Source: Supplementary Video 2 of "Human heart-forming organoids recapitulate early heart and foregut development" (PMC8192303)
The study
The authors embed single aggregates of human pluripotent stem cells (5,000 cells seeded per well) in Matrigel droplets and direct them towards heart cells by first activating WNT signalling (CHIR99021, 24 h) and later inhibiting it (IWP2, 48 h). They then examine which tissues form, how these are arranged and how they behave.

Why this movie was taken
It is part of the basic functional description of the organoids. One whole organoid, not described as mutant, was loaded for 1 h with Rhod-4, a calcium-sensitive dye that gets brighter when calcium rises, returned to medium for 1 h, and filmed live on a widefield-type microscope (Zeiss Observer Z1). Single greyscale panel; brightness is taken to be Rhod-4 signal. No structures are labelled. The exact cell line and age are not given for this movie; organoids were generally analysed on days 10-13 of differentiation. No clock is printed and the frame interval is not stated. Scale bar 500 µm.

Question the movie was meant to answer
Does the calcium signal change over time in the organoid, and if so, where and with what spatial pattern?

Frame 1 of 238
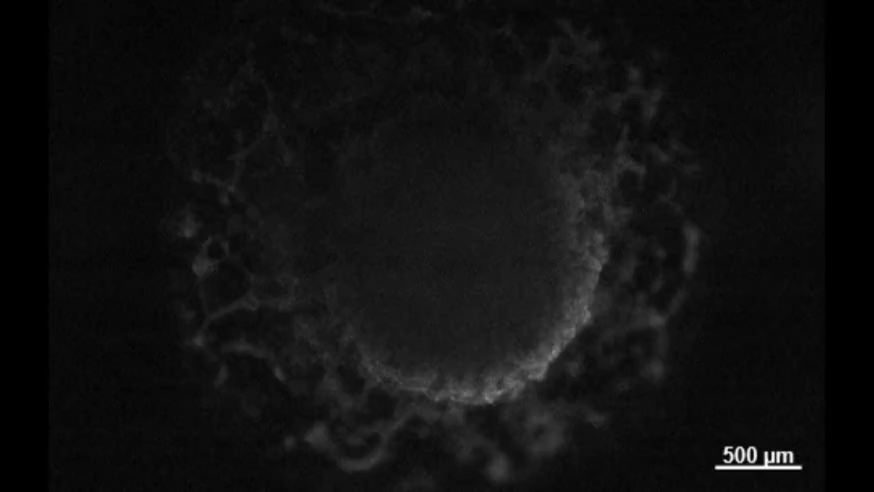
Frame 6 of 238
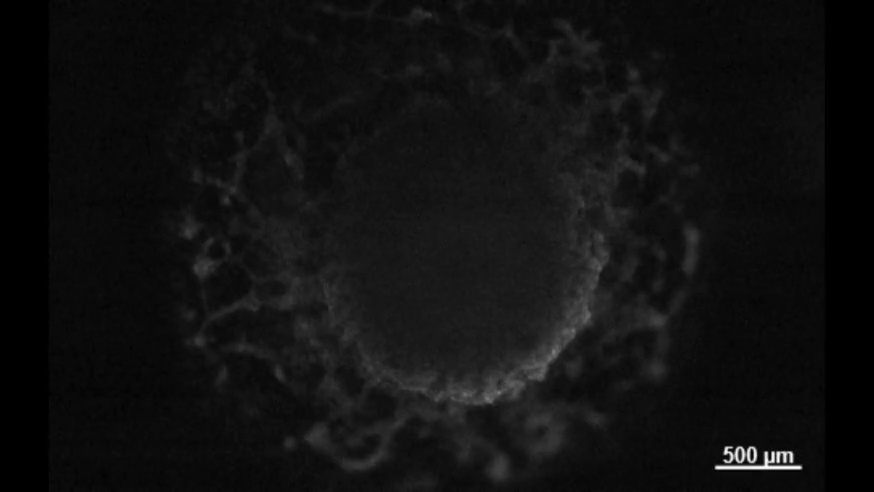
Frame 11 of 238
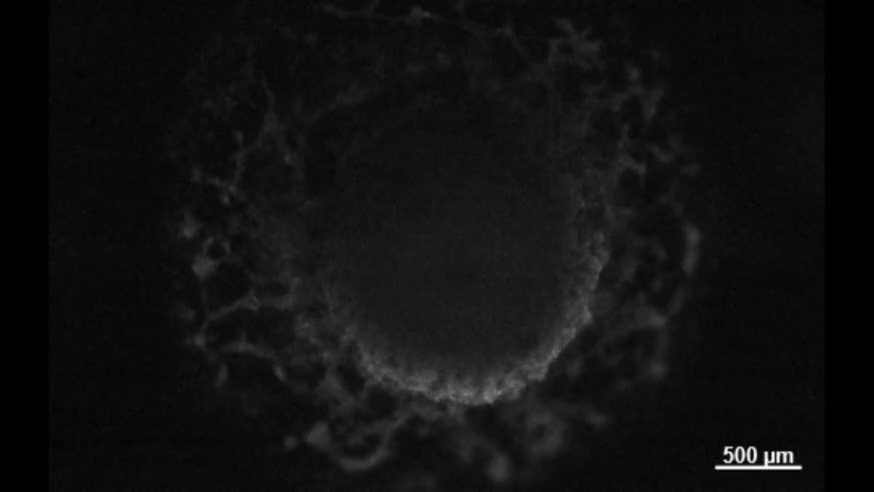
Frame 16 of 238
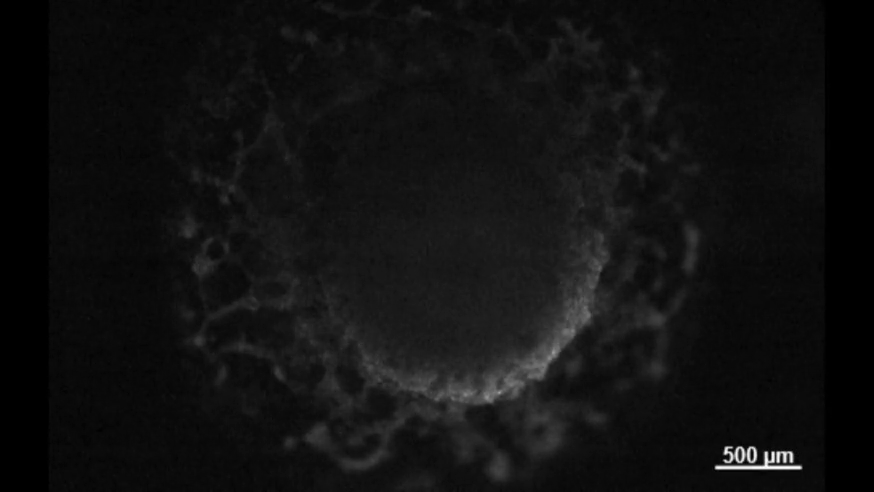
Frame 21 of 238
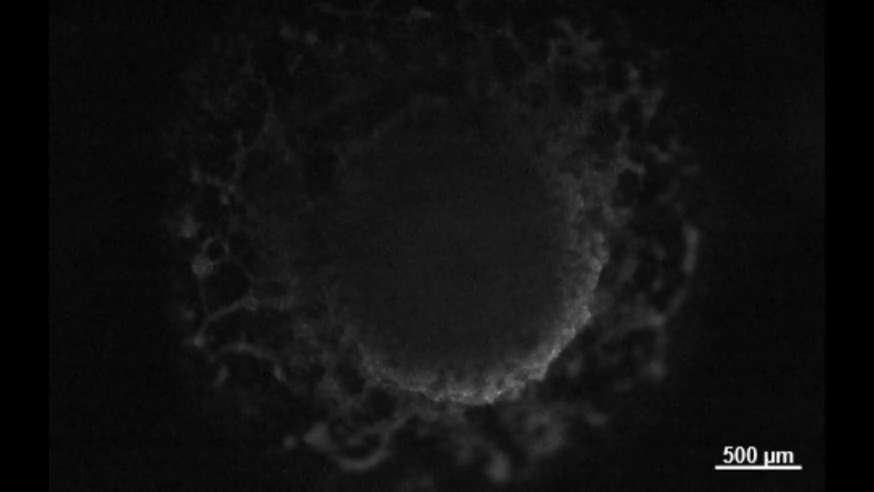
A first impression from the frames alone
The organoid wall sustains a one-way rotating calcium wave instead of beating together from one starting point. Seen: Rhod-4 signal rises in one stretch of wall while the stretch behind it falls, always in the same order around the ring. The kymograph through the arc shows twelve upstrokes from about frame 11 to frame 229, about 20 frames apart, with no reversal or stop. Activation times around the ring add up to one whole cycle, and some part of the wall is always active. Established: a single pacemaker in a uniformly conducting ring sends out two fronts that collide, whereas one-way rotation normally needs re-entry. Inference: gap-junction-coupled cardiomyocytes in the wall form a circuit long enough for cells to recover before the front returns. Path length and conduction speed, not a pacemaker, would then set the rate. The background says nothing about rotation.

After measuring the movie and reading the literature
Calcium wave circles heart organoid, already reported
In this lab-grown heart organoid each calcium beat runs round the wall in one direction, lap after lap; the authors already call this 'circular beating', and it is most likely a wave chasing its own tail, although no test in the paper rules out a hidden pacemaker.

What cannot be tested comes first: the movies contain no pacing, no voltage signal, no drug and no start or stop of the rhythm, so re-entry can be inferred but not proved.

The rotation itself is real. Activation times round the organoid wall add up to one full cycle in 11 of 11 laps. In single frames the same holds in 233 of 238, and the five exceptions lie at the two ends of the movie. It holds at every radius tested and after filtering that keeps only fine structure. The period is 19.9 frames and very regular on the well-lit wall.

The first reader's strict order around the ring is too strong for the top of the image. Along the bottom and flanks one compact front creeps forward, but the dim top is crossed in about a tenth of a cycle. Averaged over laps, the upper-left wall rises 0.035-0.05 cycle before the top, and two fronts merge there. Lap by lap this lead appears in only 7 of 11 laps, so it is a modest averaged result. Merging fronts were one of the reader's grounds for refutation, yet the total turn stays one, which an ordinary focus cannot give.

One of two comparison movies rotates. The NKX2.5-knockout organoid makes a full turn in 8 of 8 laps with a smooth advance and no early spot in its main wall. The organoid with an initiation point sends two fronts from its left wall and gives zero turns in the averaged map. It is a weak control, however: 7 of its 15 single laps gave +1, because its right side is dim and poorly timed.

Re-entry round the non-muscle core is the best explanation (about 75%). Fixed organoids show a ring and half-shell of muscle round that core, and engineered human rings carry such waves spontaneously. A pacemaker at upper left with its second front always blocked is the main rival (about 15%). Gap-junction coupling, control of rate by path length, and a route behind the core are untested.

The behaviour is not new. The paper calls circular beating typical, cites this movie, and says knockouts beat similarly; it never mentions re-entry. The group later described the same pattern in a related organoid. What is left is a measurement of a reported pattern and a mechanism known from moulded rings.

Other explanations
1. A pacemaker at upper left (about 112-150 degrees) whose clockwise front always dies against the previous lap, about 15%. For: averaged lead of 0.035-0.05 cycle and fronts merging at the top. Against: lead in only 7 of 11 single laps; needs the long-way travel time to match the pacemaker period; the KO main wall advances smoothly with no early spot and a consistent +0.10 to +0.13 cycle over the same angles in 8 of 8 laps, though that is another organoid. Not excluded.
2. Weakly coupled oscillators with a phase gradient, no true conduction, about 7%. For: calcium imaging alone cannot exclude it. Against: sharp compact front. Untested.
3. Movement, focus, spread light or processing, about 3%. Against: winding survives fine-structure filtering in two movies. For, in part: timing of the dim top could still be mixed.
4. Ordinary single focus with two fronts colliding: rejected for this movie, as it gives zero net winding.

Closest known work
PMC8192303 (source, opened): same movie, already named circular beating; mechanism and measurement absent.
PMC11567889 (opened): same group's blood-generating organoids show synchronous, circular and wave-like patterns 'equivalent to HFOs'; no re-entry wording found.
PMC7070090 (nearest for mechanism, opened): moulded human iPSC-cardiomyocyte rings spontaneously carry re-entrant calcium waves. Differs: shape imposed by a pillar.
PMC7031392 (opened): one to three travelling waves per ring, with model.
PMC6946709 (opened): most atrial engineered rings re-entrant at baseline, some one circular loop; ventricular ones seldom.
PMC11838751 (opened): activation maps of organoid surfaces; no re-entry in passages returned.
Left as new: only the phase measurement of an already reported pattern in two organoids, and the averaged early spot.

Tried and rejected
Simple focus with colliding fronts: rejected by winding of one in 11 of 11 laps. Spread light faking the turn: rejected for the winding, not for fine timing at the top. Tracing a path behind the core: inconclusive. Using lap-to-lap jitter to tell pacemaker from loop: jitter on the well-lit wall is only 0.002-0.013 cycle, too small to use (inference). Upper-left lead lap by lap: only 7 of 11. Video 3 as clean negative control: withdrawn, 7 of 15 laps give +1. Same screen direction in both rotating organoids: n = 2, no weight. Speed in mm/s: not computable.

